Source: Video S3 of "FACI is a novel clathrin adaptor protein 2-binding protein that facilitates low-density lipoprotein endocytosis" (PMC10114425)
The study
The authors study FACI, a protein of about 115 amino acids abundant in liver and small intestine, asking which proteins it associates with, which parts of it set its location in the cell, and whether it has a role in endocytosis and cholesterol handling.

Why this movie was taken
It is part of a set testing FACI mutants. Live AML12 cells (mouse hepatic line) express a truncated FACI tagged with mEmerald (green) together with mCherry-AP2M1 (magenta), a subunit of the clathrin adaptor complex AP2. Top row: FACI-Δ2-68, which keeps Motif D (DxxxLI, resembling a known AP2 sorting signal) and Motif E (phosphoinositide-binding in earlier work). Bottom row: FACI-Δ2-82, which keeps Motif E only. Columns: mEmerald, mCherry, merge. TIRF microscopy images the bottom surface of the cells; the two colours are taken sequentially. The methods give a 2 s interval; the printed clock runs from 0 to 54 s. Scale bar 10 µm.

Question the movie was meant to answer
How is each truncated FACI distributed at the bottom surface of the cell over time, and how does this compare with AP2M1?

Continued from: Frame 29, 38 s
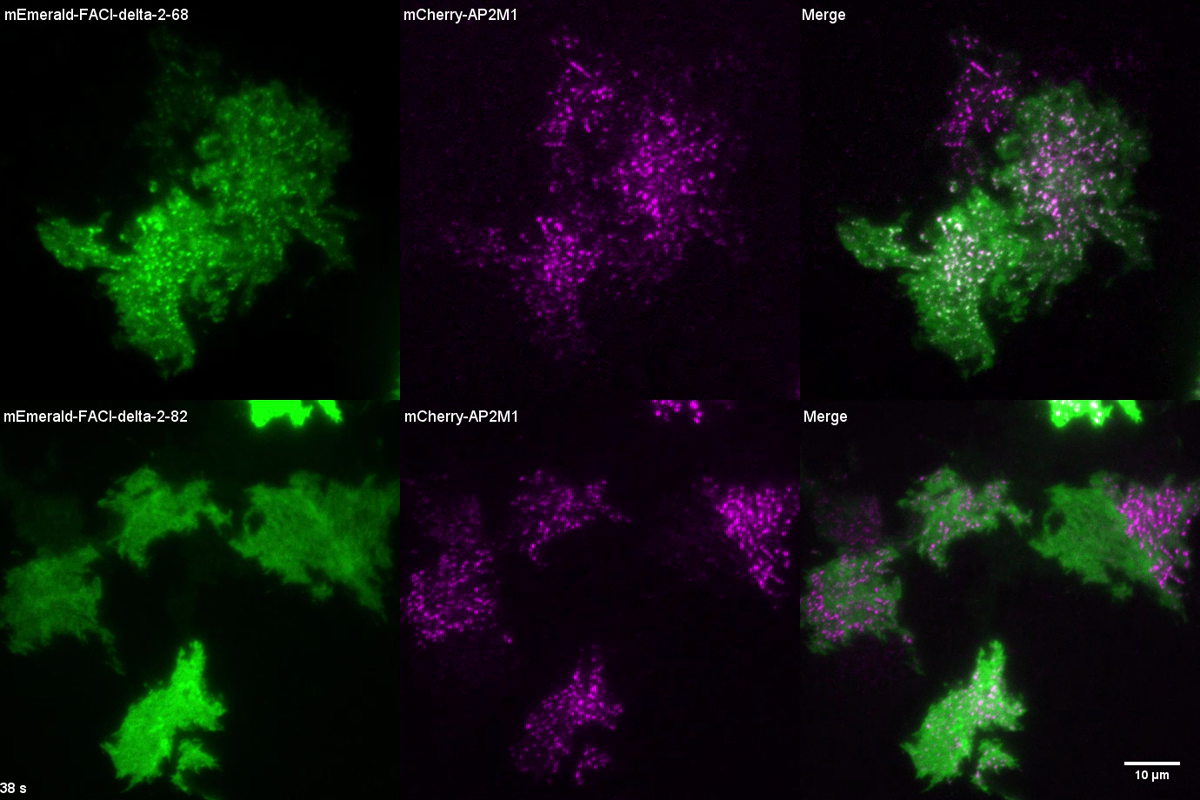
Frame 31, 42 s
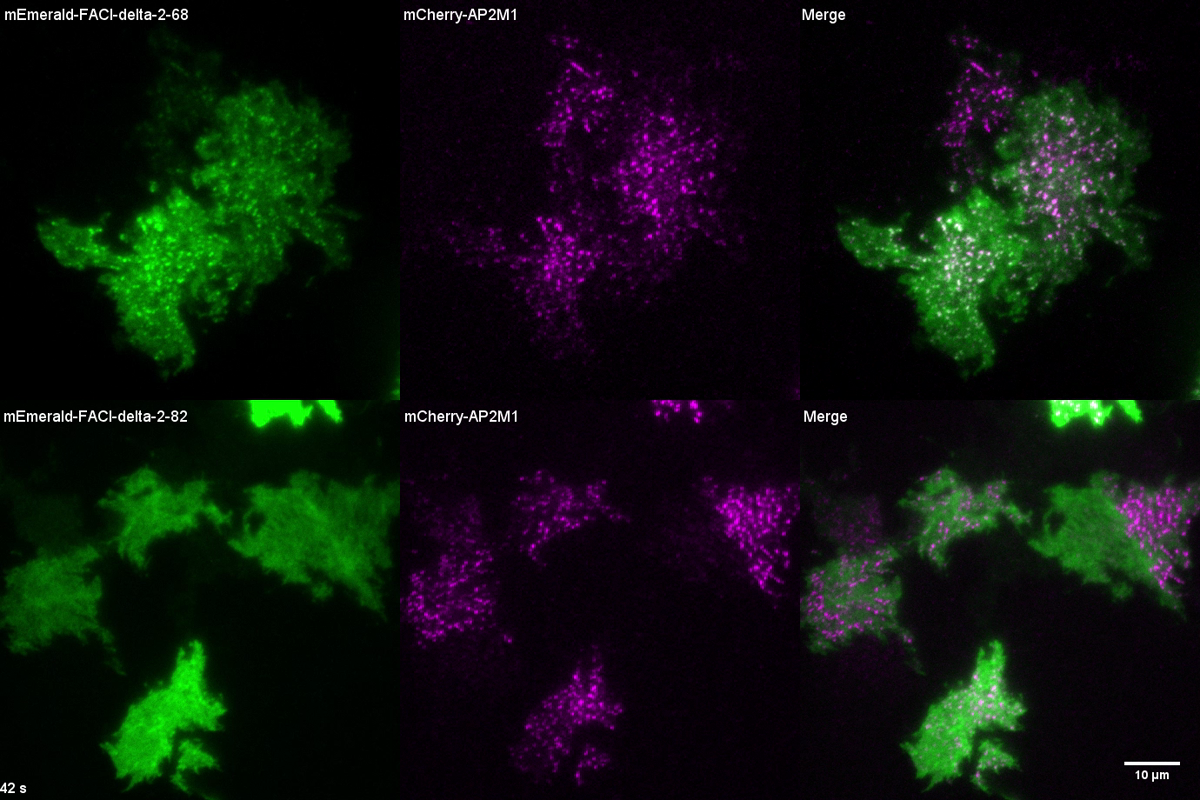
Two coats come to an end in these 4 s, and both carried FACI-Δ2-68. At the outer edge of the neighbour, the AP2M1 spot that appeared at about 22 s is nearly gone at 42 s, and its FACI-Δ2-68 punctum has faded with it: the pair rose and fell together over about 20 s. In the dense part of the bright cell, the AP2M1 spot that had strengthened from 16 s drops to background between 38 and 42 s, with its FACI-Δ2-68 lagging slightly. These are the assembly and loss expected of a coated pit, but 20 s is near the boundary between aborted and productive coats in other cells [PMC7192580], and uptake itself is not seen. Most other coats, including the main clusters in the bright cell and the rod-like AP2M1 structure in the low-FACI cell, keep their positions. AP2M1 looks slightly crisper at 42 s because the background in the FACI-Δ2-68 field is lower in this image.

FACI-Δ2-82 still spreads over the membrane without copying the AP2M1 spots, and the FACI-poor patch in the broad cell keeps its depth and outline, so the membrane there shows no sign of settling or spreading.

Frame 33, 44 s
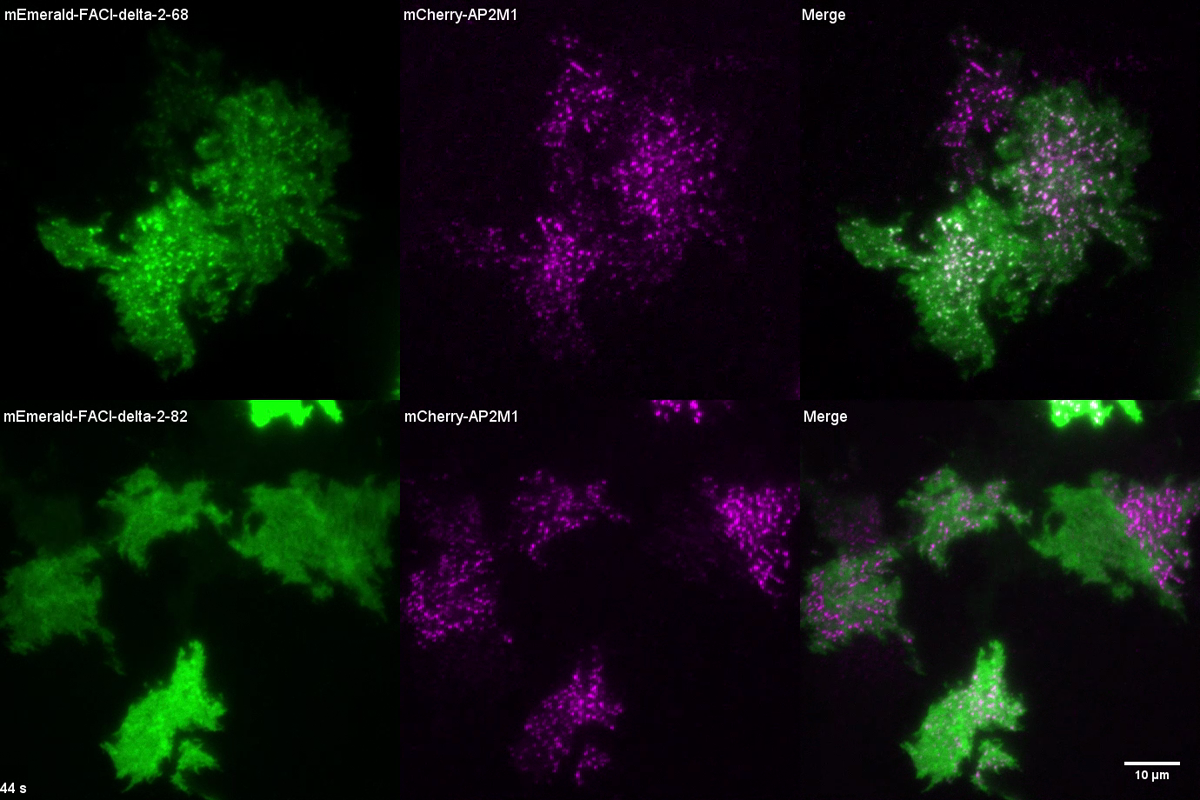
The coat population shows little change over these 2 s. The AP2M1 spot at the neighbour's outer edge, nearly gone at 42 s, has now disappeared, and its FACI-Δ2-68 punctum with it. Elsewhere in the bright FACI-Δ2-68 cell and its neighbour, AP2M1 spots keep the same arrangement, including the dimmer ones in the side lobe, and FACI-Δ2-68 stays concentrated at the main clusters above its diffuse pool. Other differences in spot brightness are small enough to be frame-to-frame flicker.

FACI-Δ2-82 also keeps its even layer. In the broad area, dense AP2M1 spots stop abruptly partway across, yet FACI-Δ2-82 continues on both sides without forming matching spots. That border is probably where two touching cells with different mCherry-AP2M1 levels meet. If so, attachment of this mutant to the membrane does not need abundant tagged AP2, which fits lipid binding through Motif E. The FACI-poor patch remains clear and unchanged.

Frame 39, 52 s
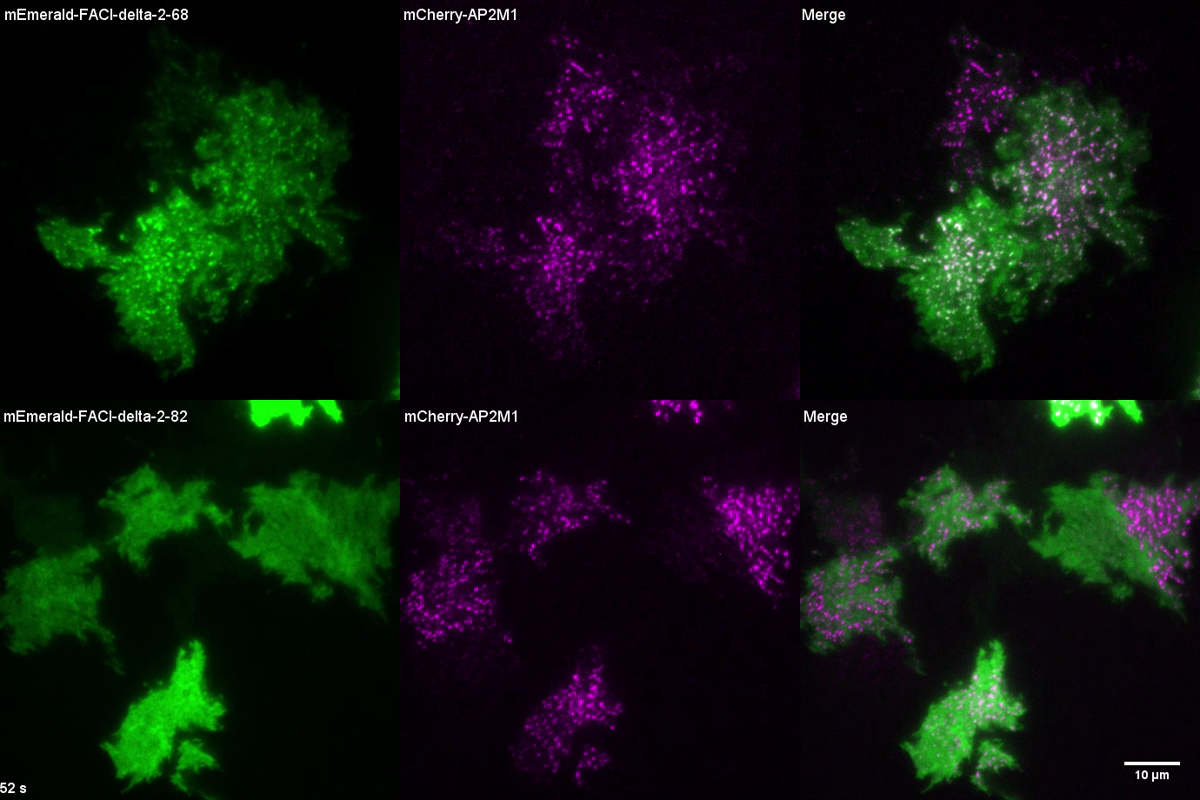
A new coat forms and takes up FACI-Δ2-68 within these 8 s. Near the margin of the neighbouring cell, a site that had no clear AP2M1 spot at 42 s and a faint one at 44 s is bright by 46-48 s, and a FACI-Δ2-68 punctum appears on it at 46 s and stays. FACI can therefore enter a coat early, within about 2 s of the visible AP2M1 rise, rather than only accumulating on old ones. Around it most coats hold: the main puncta of the bright cell and its side lobe keep their places and AP2M1 partners, and the rod-like AP2M1 structure persists in the low-FACI cell. Sites that last nearly the whole movie fit slow pits or long-lived flat coats, beside a minority that turn over in tens of seconds.

FACI-Δ2-82 still covers the membrane without copying the AP2M1 spots, whether those are old or newly formed. The contrast therefore implicates residues 69-82, which include Motif D, in coat placement. Deleting this stretch may remove more than the dileucine signal, so changing the motif alone would be the cleaner test.

In the broad FACI-Δ2-82 cell, the FACI-poor patch is unchanged in place and depth, as a gap in the footprint or raised membrane would be.

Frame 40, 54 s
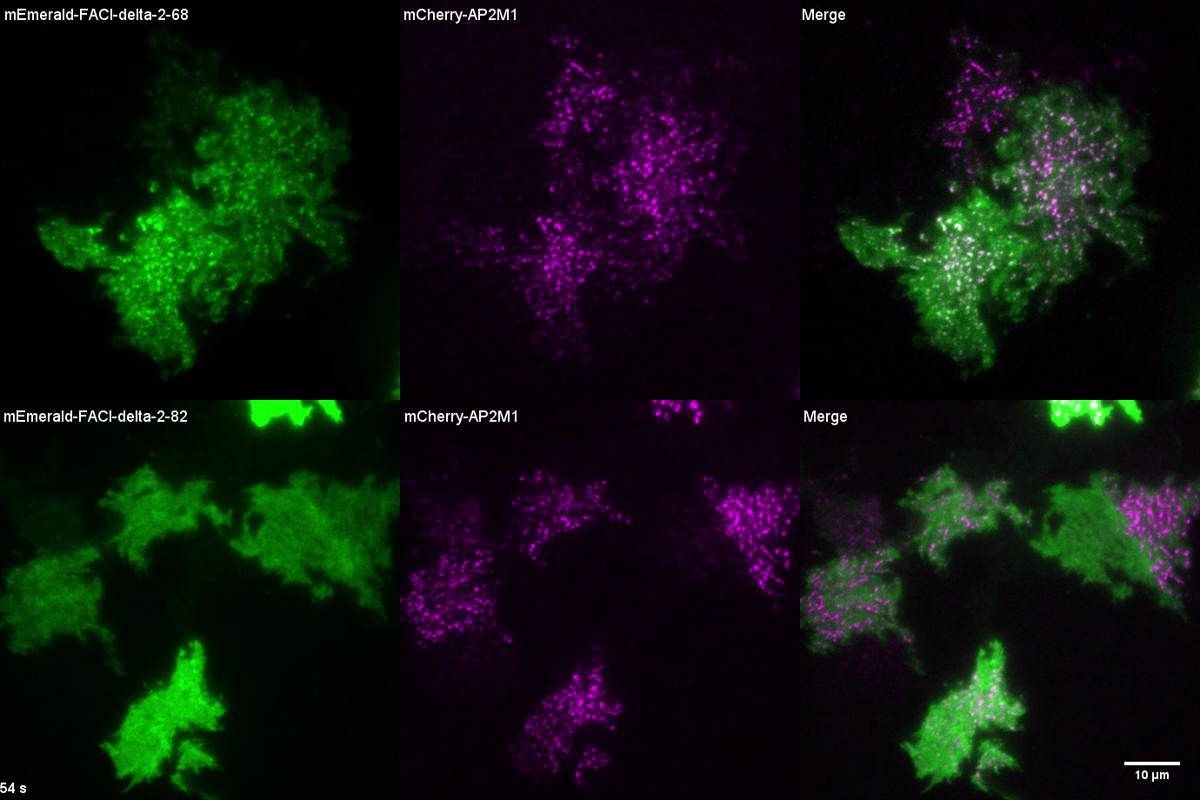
The endocytic coats and both FACI pools end the movie in the same overall arrangement as at the start, with no change over these last 2 s beyond flicker. FACI-Δ2-68 still marks the main AP2M1 clusters above its diffuse membrane pool, and the side-lobe puncta and rod-like AP2M1 structure remain. FACI-Δ2-82 still covers the membrane evenly beside and across AP2M1-rich areas.

Over 54 s, the difference between the mutants is one of placement that holds while coats turn over. About 70% of the brighter AP2M1 spots in the FACI-Δ2-68 cells stayed throughout; where others appeared or vanished, FACI-Δ2-68 generally came and went with them, whereas FACI-Δ2-82 did not follow the coats in its cells. The region retaining Motif D probably lets AP2 coats hold FACI, while the remainder with Motif E suffices for a broad layer at the cell base. Direct AP2 binding, lipid binding and cargo uptake are not tested here, and loss of an AP2M1 spot does not prove that a vesicle went in.

The FACI-poor patch in the broad cell has kept its place and depth since 0 s, which fits a persistent gap or raised membrane.

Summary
AP2 normally gathers cargo at PI(4,5)P2-rich plasma membrane and recruits clathrin, so AP2M1 spots probably mark coats on the cell base. From 0 s, FACI-Δ2-68 occupied two pools: a diffuse membrane layer and many puncta, most of them coinciding with AP2M1, in bright and dim cells alike. FACI-Δ2-82 formed a broad, nearly even layer without comparable puncta, although AP2M1 spots were plentiful in several of its cells.

Both patterns held to 54 s while the coats slowly turned over. About 70% of the brighter AP2M1 spots in the FACI-Δ2-68 cells lasted the whole movie, and roughly one in six appeared or vanished. FACI-Δ2-68 generally moved with them: a coat and its FACI were lost together soon after 4 s, a pair at a cell edge rose from about 22 s and was gone by 44 s, and a new coat gained FACI at 46 s. FACI-Δ2-82 did not follow coats that formed or disappeared. AP2M1 loss may mean uptake or disassembly, and internalisation itself was not seen.

The simplest model is that Motif E supports membrane attachment while the region containing Motif D adds placement in AP2 coats. A FACI-poor patch in the broad FACI-Δ2-82 cell stayed unchanged from 0 to 54 s, so it shows no membrane movement.

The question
FACI-Δ2-68 is both diffuse and punctate, and most of its puncta overlap AP2M1 throughout: its signal at AP2M1 spots stands about 25-30% above the local layer. FACI-Δ2-82 remains broadly even; its signal at AP2M1 spots is at most a few per cent above that at random membrane points. The movie answers the distribution question clearly: 0 s shows the contrast, 14, 32, 42 and 54 s show it persisting, and coats caught forming or ending show that FACI-Δ2-68 loads and leaves with AP2M1. It answers the mechanism only partly. Residues 69-82 are implicated in coat placement, and deleting them removes more than the dileucine signal. The companion Video S2 narrows this: FACI lacking DxxxLI alone spreads evenly over AP2M1 spots, while FACI lacking another motif, YxxL, keeps some enrichment there. Few cells are shown and expression differs, so very weak FACI-Δ2-82 enrichment is not excluded. Direct binding and uptake are not tested.

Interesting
1. FACI-Δ2-68 enters at least one coat within about 2 s of its visible AP2M1 rise (44-46 s) and falls with AP2M1 when coats end. I am confident of the joint changes but not of their outcome. Adding dynamin, or a pH-sensitive cargo, would separate pits that pinch off from coats that abort.

2. A rod-like AP2M1 structure about 4 µm long persists for 54 s in the low-FACI cell, and the little FACI-Δ2-68 there is enriched along it. It could be an elongated flat coat or a row of unresolved pits. Persistence is clear; structure is not. In other cells flat plaques last several minutes against about one for pits [PMC2731173], so longer TIRF movies with clathrin, followed by correlative electron microscopy, would test this.

3. The FACI-Δ2-82 layer shows fine streaks in the broad cell whose pattern hardly changes over the 54 s; their apparent fading at 16 s is within image variation. They could reflect membrane ridges over actin bundles, or uneven contact with the glass. The pattern is secure, its cause is not. A neutral membrane marker and an actin label, with and without mild actin disruption, would separate topography from FACI enrichment.

